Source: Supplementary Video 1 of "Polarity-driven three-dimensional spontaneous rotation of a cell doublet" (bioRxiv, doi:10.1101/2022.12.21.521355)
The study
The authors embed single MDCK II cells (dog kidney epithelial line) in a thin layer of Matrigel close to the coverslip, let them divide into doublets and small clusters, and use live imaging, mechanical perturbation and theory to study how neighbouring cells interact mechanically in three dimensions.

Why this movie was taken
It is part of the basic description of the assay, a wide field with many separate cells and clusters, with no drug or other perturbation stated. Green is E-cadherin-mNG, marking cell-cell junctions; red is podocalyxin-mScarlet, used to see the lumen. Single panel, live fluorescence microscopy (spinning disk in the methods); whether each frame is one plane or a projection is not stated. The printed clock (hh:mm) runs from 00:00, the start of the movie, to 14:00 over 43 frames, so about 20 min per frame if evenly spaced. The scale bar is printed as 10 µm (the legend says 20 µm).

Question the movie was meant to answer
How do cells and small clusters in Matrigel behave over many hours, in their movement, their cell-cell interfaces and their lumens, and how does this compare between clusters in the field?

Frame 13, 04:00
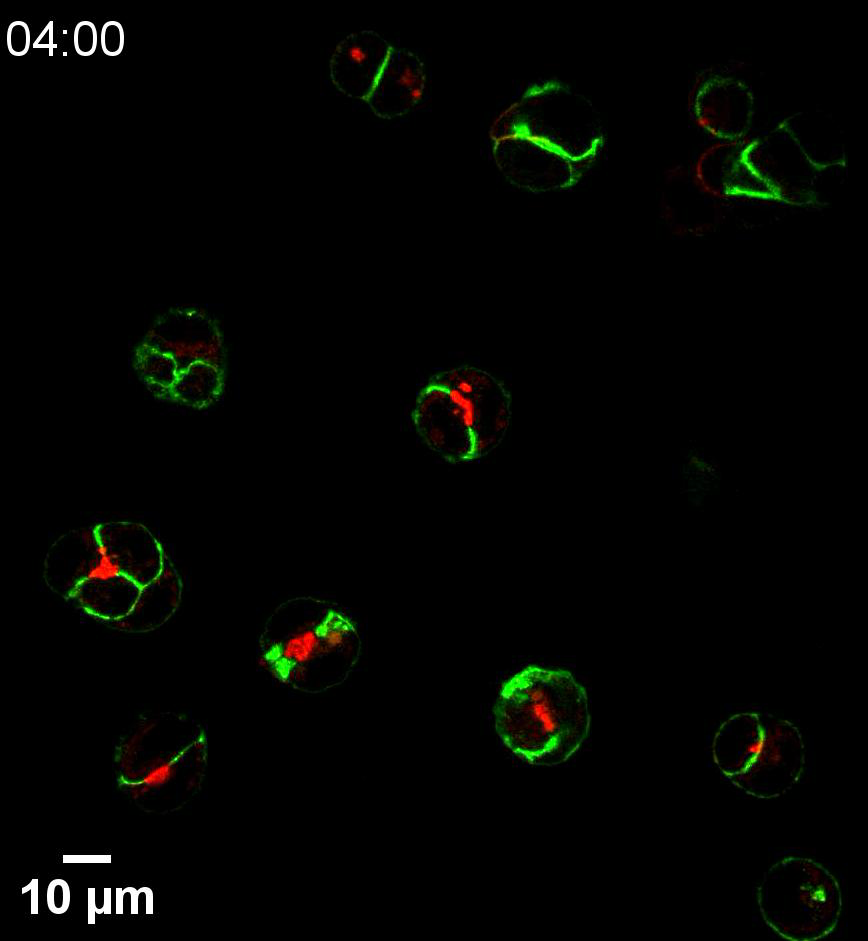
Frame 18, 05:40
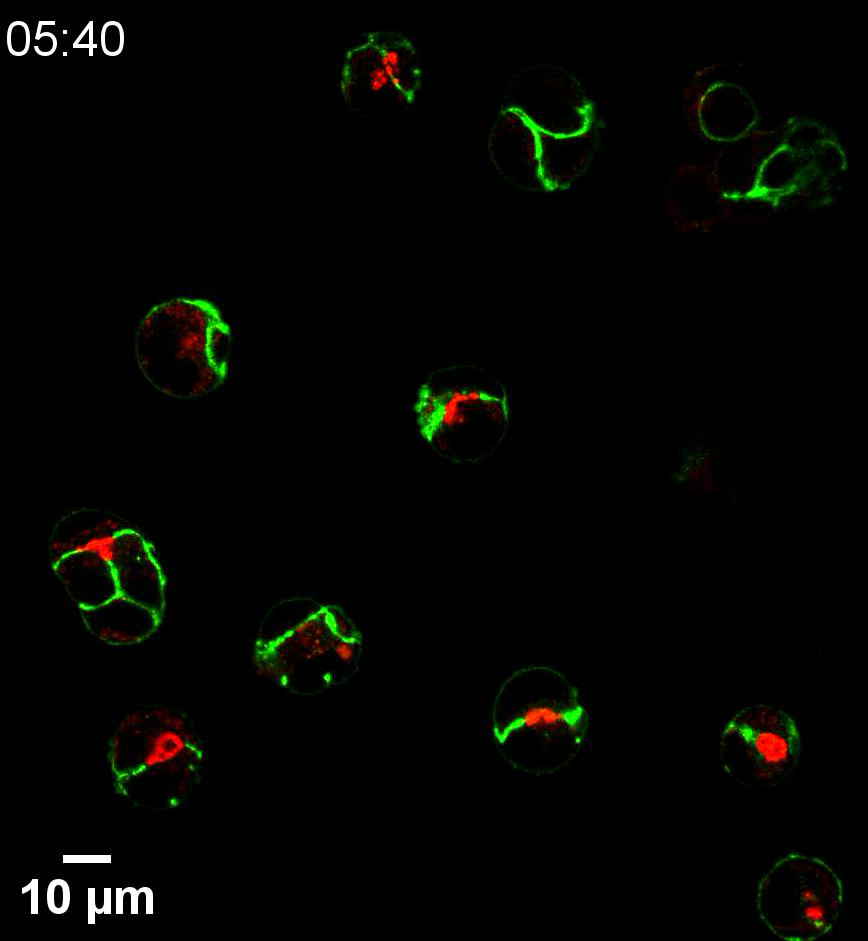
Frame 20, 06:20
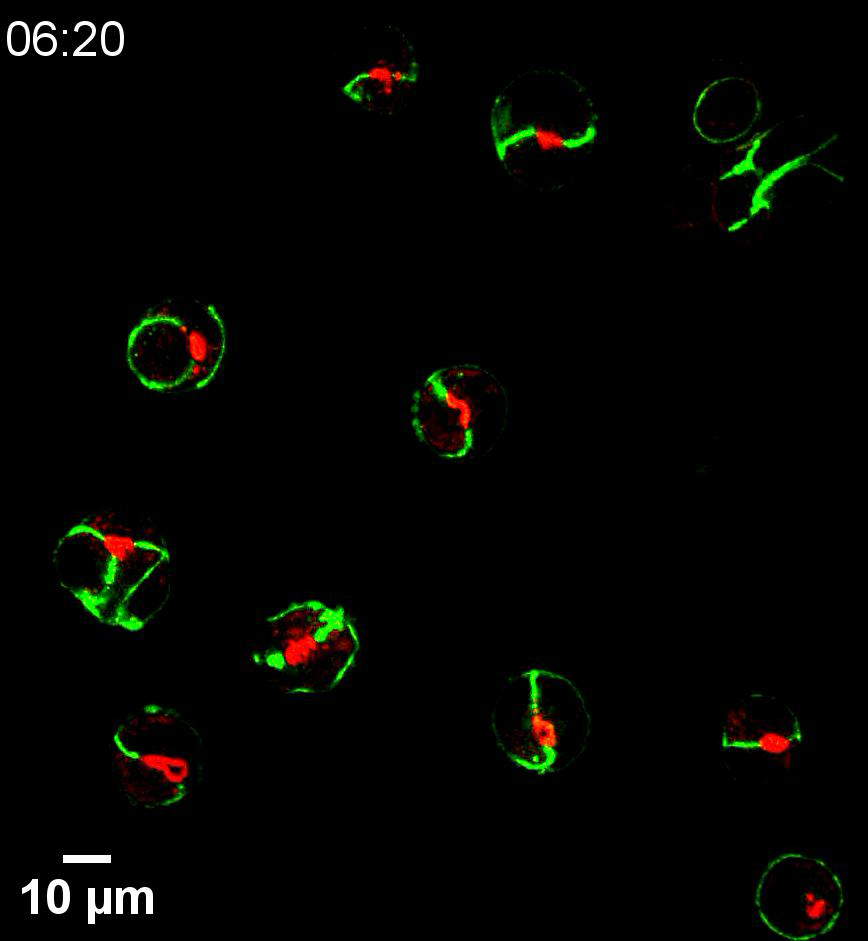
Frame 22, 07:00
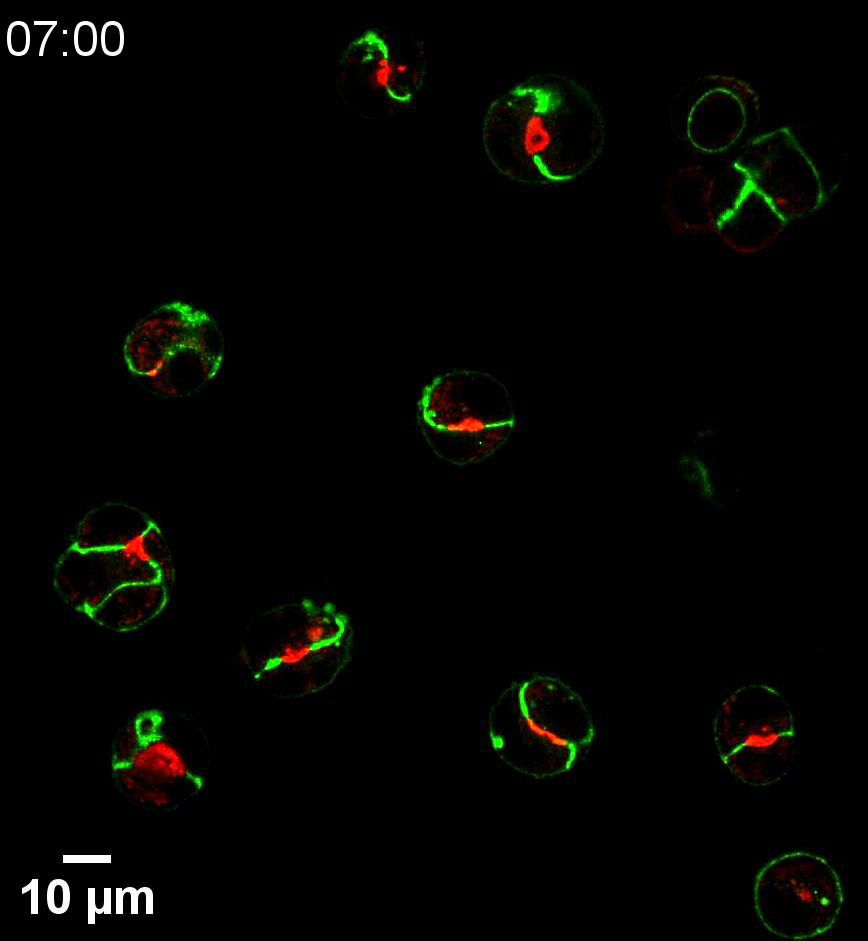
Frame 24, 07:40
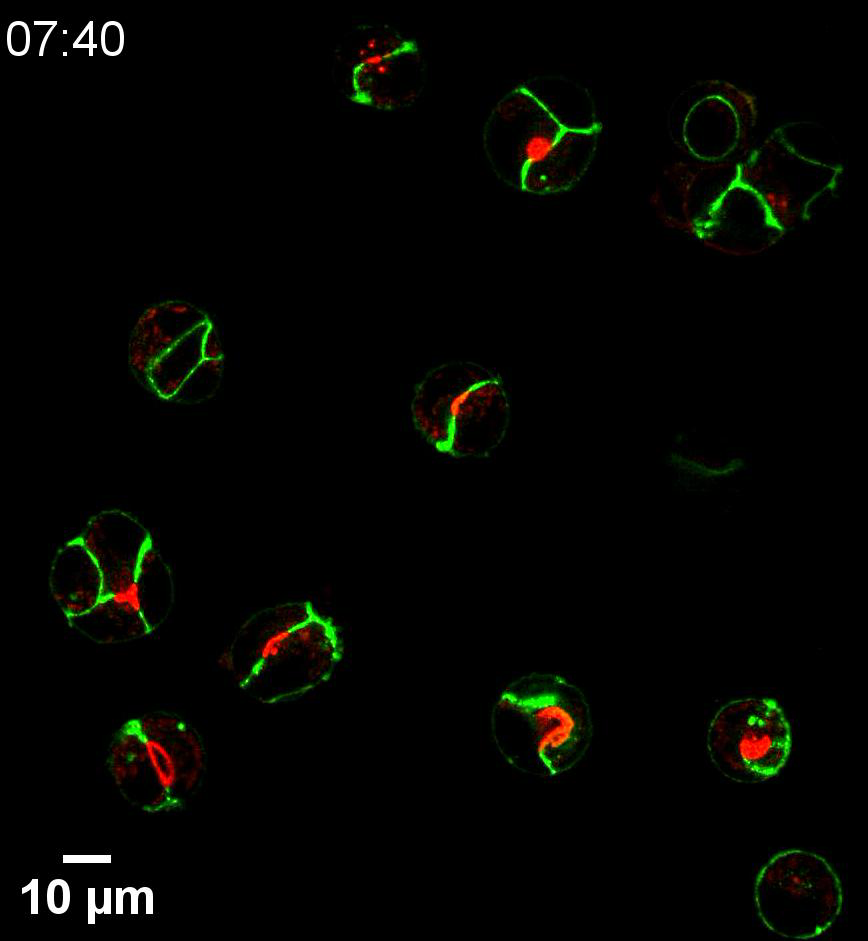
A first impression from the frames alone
A round E-cadherin-bounded body sits inside or against a larger outline for about seven hours, seems to shrink, then vanishes: possible cell-in-cell event. At 03:00-03:20 a small round profile contains podocalyxin. From about 04:00 it is a clean E-cadherin ring, with podocalyxin on its edge at 04:40-05:20 and a faint larger outline around it. It remains nearly circular while neighbouring contacts fold into a knot. It looks smaller by 11:20 and is gone at 11:40, just before the cluster becomes smooth. My notes preferred a cupped contact seen down its axis, but a cup should change shape as the cells move, and this ring stays closed for many frames. Entosis is known to use E-cadherin adhesion in epithelial cells. A neighbour above or below the section, or loss by focus change, remains possible.

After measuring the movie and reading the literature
One cell deeply wrapped by its neighbour
In one cell pair out of the six followed in this movie, one kidney cell appears as a closed ring inside its neighbour for about eight hours, and a single optical slice cannot show whether it is fully enclosed or, as seems likelier, sits in a deep open cup.

Whether one epithelial cell sits beside its neighbour or inside it cannot be read from one section unless the section is followed through a turn or in z. What could not be tested here comes first: this movie has no z-stack, no nuclear label and one junction colour, so an open cup and a full enclosure were not separated.

Seen: one pair, beside the upper-right cluster, shows a closed E-cadherin ring in 26 of 26 frames from 03:00 to 11:20, inside a faint outline no larger than that of ordinary doublets. By eye, five isolated doublets show such a ring in at most 1 of 160 cell-frames, so it is unusual in this field. The ring does not simply shrink; its radius rises, dips, recovers and falls. After it goes, a contact remains, first diffuse and then as an arc and a line.

The frames around the ring favour a two-cell contact. A side-on contact precedes it, a lumen patch lies over the broad early ring, podocalyxin later sits in its wall, and a side-on contact follows. The paper describes bowl-shaped interfaces in doublets. The two-colour doublet of SV3 shows green within magenta in one frame, with magenta stronger outside 94% of the rim, and, less completely, magenta within green later. Its contacts are open between those times. Nested-looking sections can therefore arise without lasting engulfment.

Several measurements went the other way. The ring wall is 4.0-4.5 pixels wide in frames 20-29, as sharp as contacts seen edge-on (5.5-6.5 pixels), so the wall is steep. A shallow bowl would look broad, and typical deflections in the paper are about 0.5-1.5 um. The later SV3 frames that look nested by eye were not confirmed by the fit. No other counted doublet held a ring for hours. The changing radius also fits slicing through an enclosed cell.

I therefore prefer a deep cup held end-on (about 60%), leave reversible full enclosure at about 24%, and give a third cell about 11%. The cause is inference only; contact with the neighbouring cluster may have kept the pair from tumbling. The paper says all clusters rotate; this pair shows no tumbling out of the plane, but it may spin about the optical axis, so it does not refute that statement. Fig. 1b leaves this cluster out.

The nearest papers opened are the source preprint, for bowl-shaped interfaces, and a report of reversible entrapment in other cells. What is left as new is one long-lived case, n = 1. A z-stack of this field, or mosaic two-colour doublets followed for 10 h beside clusters, would decide it.

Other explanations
1. Reversible full enclosure (cell-in-cell followed by release), about 24%. For: 26 of 26 frames closed, steep wall, surrounding outline, rarity in the field; reversible entrapment is known elsewhere. Against: side-on contact before and after, lumen in the contact, no closure shown in z.
2. Completed entosis with death of the inner cell, about 3%. Against: contact persists after f36, no steady shrinkage; no lysosome or death marker, so not excluded.
3. A third cell or a neighbour above or below gives the outer outline, about 11%. For: the pair abuts an irregular cluster; another contact lies just right of the ring in f31-33; nuclei are not labelled, so the number of cells is unknown. Against: outline stays with the ring for hours.
4. Imaging or compression artefact, about 1%. Against: 26 consecutive frames.
5. Aliasing of a fast rotation, under 1%: it needs about a turn per 20 min; the reported speed is about a turn per 2 h.

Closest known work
Nearest: the source preprint 10.1101/2022.12.21.521355 (opened), with the same cells and bowl-shaped interfaces. Left as new: one pair in which a closed, steep-walled section lasts 8 h 20 min.
PMC8885815 (opened, passages): reversible entrapment of MDA-MB-231 cells by RPE1 cells, ROCK-dependent, often resolving within hours. Similar in-and-out course; different cells, two colours, enclosure claimed.
PMC5505699 (opened, passages): entosis among adherent epithelial cells after Cdc42 depletion, with partial and complete forms. Different cells and a perturbation; the keyword MDCK brought up only a reference.
PMC11609601 (opened, passages): polarity of MDCK doublets in Matrigel; no nested ring in the passages read.
PMC9816111 (not opened, abstract only): entosis-like process in Pals1-mutant brain.

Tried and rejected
The blind closed-ring detector is not a usable rate: it fires on outer outlines and closed profiles in multicell groups and misses 8 of 26 frames of the visible ring. Lagged correlation (0.59 at lag 3 against 0.21-0.41 in eight other clusters, but 0.75 against up to 0.70 at lag 1) is biased, because the crop was centred on the ring and a circle is insensitive to in-plane rotation. The podocalyxin crescent moves from about 150 to 35 degrees between f17 and f28: the pair may spin about the optical axis, so 'does not rotate' is not claimed. My first draft said SV3 proves that nesting is only section geometry and put nested runs there at 50-60 min; the measurement in a check does not support that strength, so both were withdrawn. Mean SV3 colour values are uninformative. Searches in checks found no face-on locked doublet.

